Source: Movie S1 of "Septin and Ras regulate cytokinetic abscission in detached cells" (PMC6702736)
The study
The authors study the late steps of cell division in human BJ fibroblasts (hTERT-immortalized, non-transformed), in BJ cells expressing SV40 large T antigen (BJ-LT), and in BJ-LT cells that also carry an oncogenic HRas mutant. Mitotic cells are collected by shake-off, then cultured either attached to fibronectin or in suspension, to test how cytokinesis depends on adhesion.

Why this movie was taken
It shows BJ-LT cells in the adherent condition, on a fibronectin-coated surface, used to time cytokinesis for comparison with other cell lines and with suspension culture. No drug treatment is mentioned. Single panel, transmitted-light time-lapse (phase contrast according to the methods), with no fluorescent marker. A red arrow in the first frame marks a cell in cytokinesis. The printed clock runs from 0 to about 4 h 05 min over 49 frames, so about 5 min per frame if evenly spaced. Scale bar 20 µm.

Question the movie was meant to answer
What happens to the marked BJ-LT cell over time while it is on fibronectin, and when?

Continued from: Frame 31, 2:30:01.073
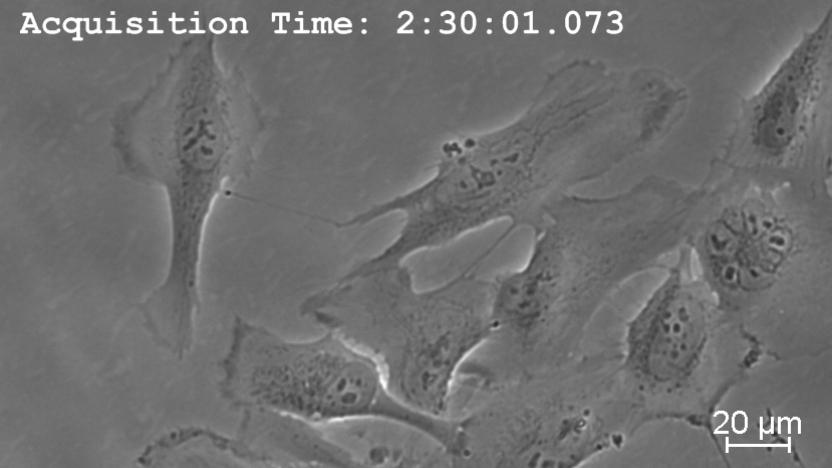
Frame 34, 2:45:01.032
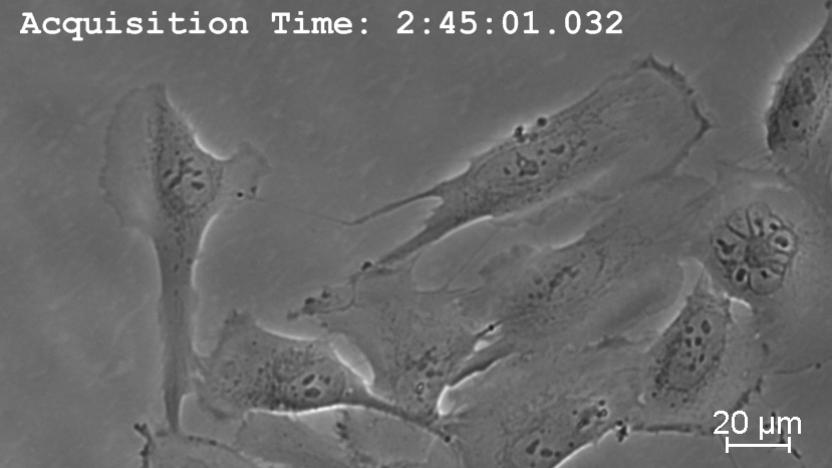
The marked daughters are now moving apart from both sides, and their bridge still shows no visible cut. The nuclei have separated from about 90 to 108 µm. The tethered daughter's nucleus advanced roughly 16 µm, mostly by 2:40, behind a broad front that became ruffled. The outer daughter repolarized: its far end collapsed to a concave edge while its narrow end extended to the neighbouring cells, and its nucleus followed by about 12 µm. Myosin-driven retraction at one end and protrusion at the other probably explain this.

The bridge thread remains straight and about 35 µm long, so the bodies are moving faster than its attachments. A new small lamella on the outer daughter has grown up to the probable midbody, where two granules now lie; the second may be a vesicle or a bulge on the bridge. The thread is faint there, so a cut can't be excluded.

In the second pair, the upper daughter's nucleus moved about 16 µm away as its lamella filled the neighbouring gap. Gaps opened around the bridge again, exposing a taut dark strand with its midbody, apparently uncut.

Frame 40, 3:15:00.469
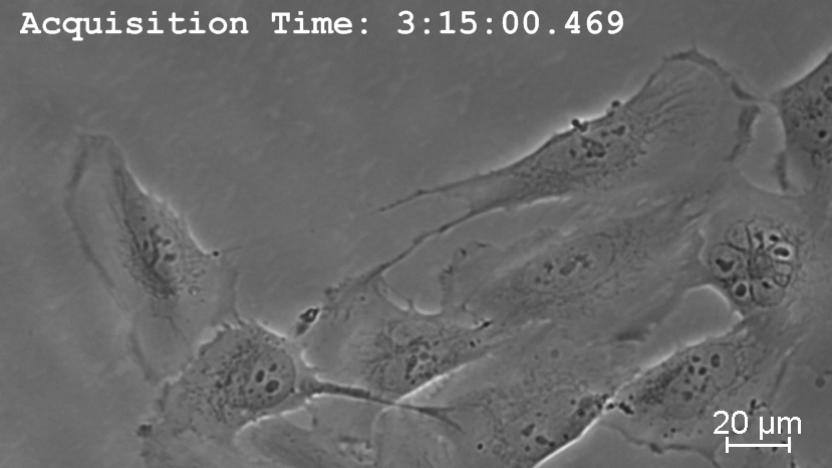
The marked daughters' bridge apparently still holds at 3:15, but it is stretched thin. The midbody stood about 36 µm from the tip of the tethered daughter's tail at 2:45 and 29 µm at 3:00, as it was drawn toward that daughter. The distance then rose to about 38, 43 and 53 µm at 3:05, 3:10 and 3:15 as the outer daughter carried the midbody away. The thread stayed straight and aimed at the tail tip throughout and faded as it lengthened, as expected if a limited amount of membrane is being drawn out. At 3:15 it is barely traceable. A darker arm, about 9 µm long, stays beside the midbody on the tethered daughter's side; it was already there before the stretch, so it is not a newly broken end. It is probably the denser, microtubule-rich part of the bridge. The midbody itself now rests against the outer daughter's edge. The extra granule at 2:45 soon disappeared, so it was probably not a second midbody.

Migration supplied the stretch: the nuclei are now about 140 µm apart. The outer daughter withdrew its old end and moved roughly 27 µm toward its neighbours, as its narrow process widened into a lamella. The tethered daughter advanced about 19 µm and now touches another cell.

The second pair's bridge gaps have largely closed; its midbody granule remains, with no visible cut.

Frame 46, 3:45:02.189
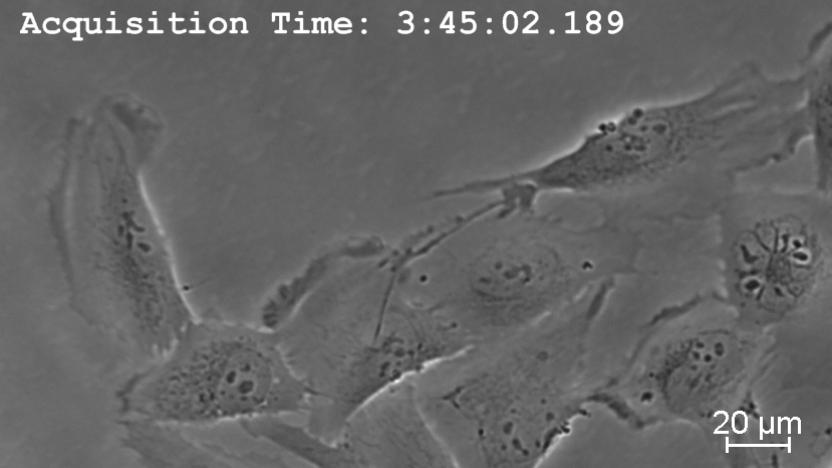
The marked daughters' bridge probably broke in this interval, most likely between 3:25 and 3:30. At 3:20 and 3:25 the midbody stood well clear of the outer daughter's withdrawing edge, having moved about 3 and then 5 µm toward the tethered daughter's tail, which suggests a bridge still pulled from that side. The thread itself is marginal at 3:20 and undetectable at 3:25, so it could already have failed by then. Between 3:25 and 3:30 the midbody jumped about 13 µm back while neighbouring cells barely shifted, then settled against the outer daughter by 3:45. That recoil best fits tension release on the tethered daughter's side, beyond the dark arm that stays with the midbody. Detachment of a stuck or loosely tethered remnant is possible, and abscission versus tearing remains unresolved.

The nuclei are now about 160 µm apart. The tethered daughter advanced as its bridge-side tail thinned and withdrew, while the outer daughter reversed, raising ruffles at its far end.

In the second pair, the upper daughter lost its neighbour: its front crumpled into a dark mass by 3:35, then shrank to a granule, as expected if myosin II reeled in a released lamella. Its nucleus moved roughly 19 µm toward its sister. Their probable midbody shifted about 9 µm toward the lower daughter's body between 3:35 and 3:45 while its strand shortened and it faded. Release from the upper daughter could do this, but so could dragging by the moving lamellae, so abscission stays uncalled.

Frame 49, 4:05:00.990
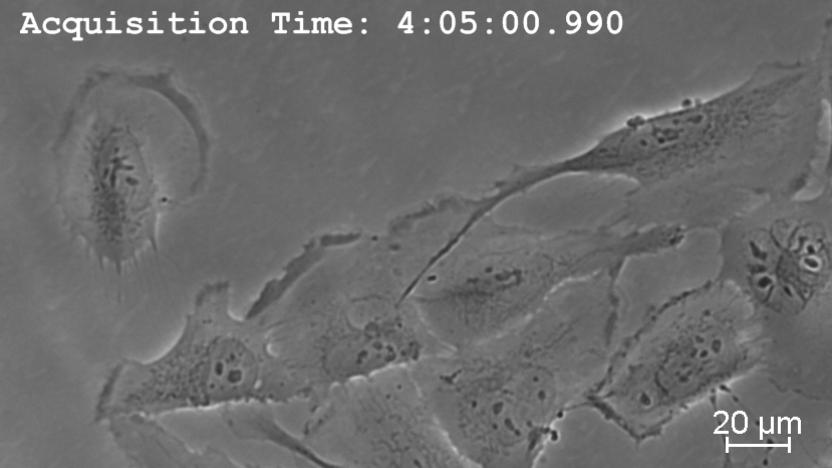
The marked cell's daughters have ended the movie as two independently migrating cells, with no sign that a bridge still connects them. Their nuclei are now about 175 µm apart. The outer daughter's rear let go of the neighbouring cell between 3:50 and 4:00 and retracted into short spikes, while a broad, ruffled crescent formed ahead of its nucleus, which advanced roughly 20 µm. Its probable midbody travelled about 29 µm with the cell's edge, trailing only its short arm. A granule stuck to fibronectin would have stayed behind, so this daughter probably kept the remnant after the bridge failed, most likely between 3:25 and 3:30. Abscission and traction-driven tearing remain indistinguishable.

The tethered daughter's front filled most of the gap before its neighbour, while its rear became a long tapered tail over adjacent cells, probably held by a few lasting adhesions as myosin II pulls.

In the second pair, the upper daughter apparently spread a thin lamella back into the gap its front had left, then contracted it into a dark, blunt process by 4:00. Their midbody granule was still visible at 3:50, lying over the lower daughter's side of the junction, but can't be identified at 4:00 or 4:05. Abscission there stays uncalled.

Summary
BJ-LT fibroblasts divide here by pairing a contractile ring with adhesion-based spreading and migration. The marked cell was furrowing at 0:00, and its daughters were respreading on fibronectin by 0:10. They stayed joined by a thin strand with a probable midbody, clear at 0:45. Their movement was not a steady pull: the tethered daughter moved away, returned from about 0:50 to 1:20, then left again by 1:35. The strand shortened until the midbody lay at the sisters' corner of contact, then was drawn out again into a long thread from 1:40. At 2:25 it was still straight while its attachment slid along the outer daughter, and at 3:15 it was barely traceable, with about 53 µm between the midbody and the tethered daughter's tail. Integrin-based traction and myosin contraction probably supplied the tension. The bridge most likely failed between 3:25 and 3:30, when the midbody recoiled, and by 4:05 the daughters were migrating independently with nuclei about 175 µm apart. A neighbouring cell furrowed at 0:45 and its daughters flattened similarly; their central bridge was convincing at 1:35.

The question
On fibronectin, the marked BJ-LT cell completes furrowing within about 10 minutes, respreads, and apparently separates into two daughters after a long bridge stage. The movie answers this partly. Furrowing and spreading are clear at 0:00-0:45, and separated, motile daughters at 4:05, with no sign of furrow regression or refusion. The time of final separation is inferred: the thread can be traced to 3:15, is marginal at 3:20 and is lost at 3:25, and the recoil at 3:25-3:30 gives about 3.5 hours after recording began. Furrow onset was missed, so the interval from furrow onset is slightly longer. A cut too fine to see before then is possible, and abscission can't be distinguished from tearing: fibroblasts can break a bridge by traction without ESCRT, as seen after a period in suspension (PMC5823655), but in adherent fibroblasts with FAK inhibited, strong pulling did not complete abscission (PMC5058720). Suspension and other cell lines aren't shown.

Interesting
First, the outer daughter seems to carry the midbody remnant at its edge at 4:05, suggesting one-sided breakage and inheritance. I am moderately confident. Labelled MKLP1, tubulin and CHMP4B would show where the bridge breaks and whether ESCRT-III arrives first.

Second, one daughter apparently inherits an extension kept through mitosis and spreads along it. This attachment memory could bias polarity, although that daughter's reversals show it doesn't fix direction. Inheritance is fairly likely; its influence is a guess. Membrane and active-integrin markers, with laser cutting of the extension, would test it.

Third, an interphase neighbour keeps a rosette of nucleus-like lobes, arranged around a granular centre, throughout the movie with little change. It could be a multilobed or multinucleate cell from an earlier faulty division, tolerated because large T disables p53 and Rb. The rosette is clear, its origin uncertain. DNA, lamin and centrosome labelling, plus longer lineage tracking and comparison with BJ cells, would test this.

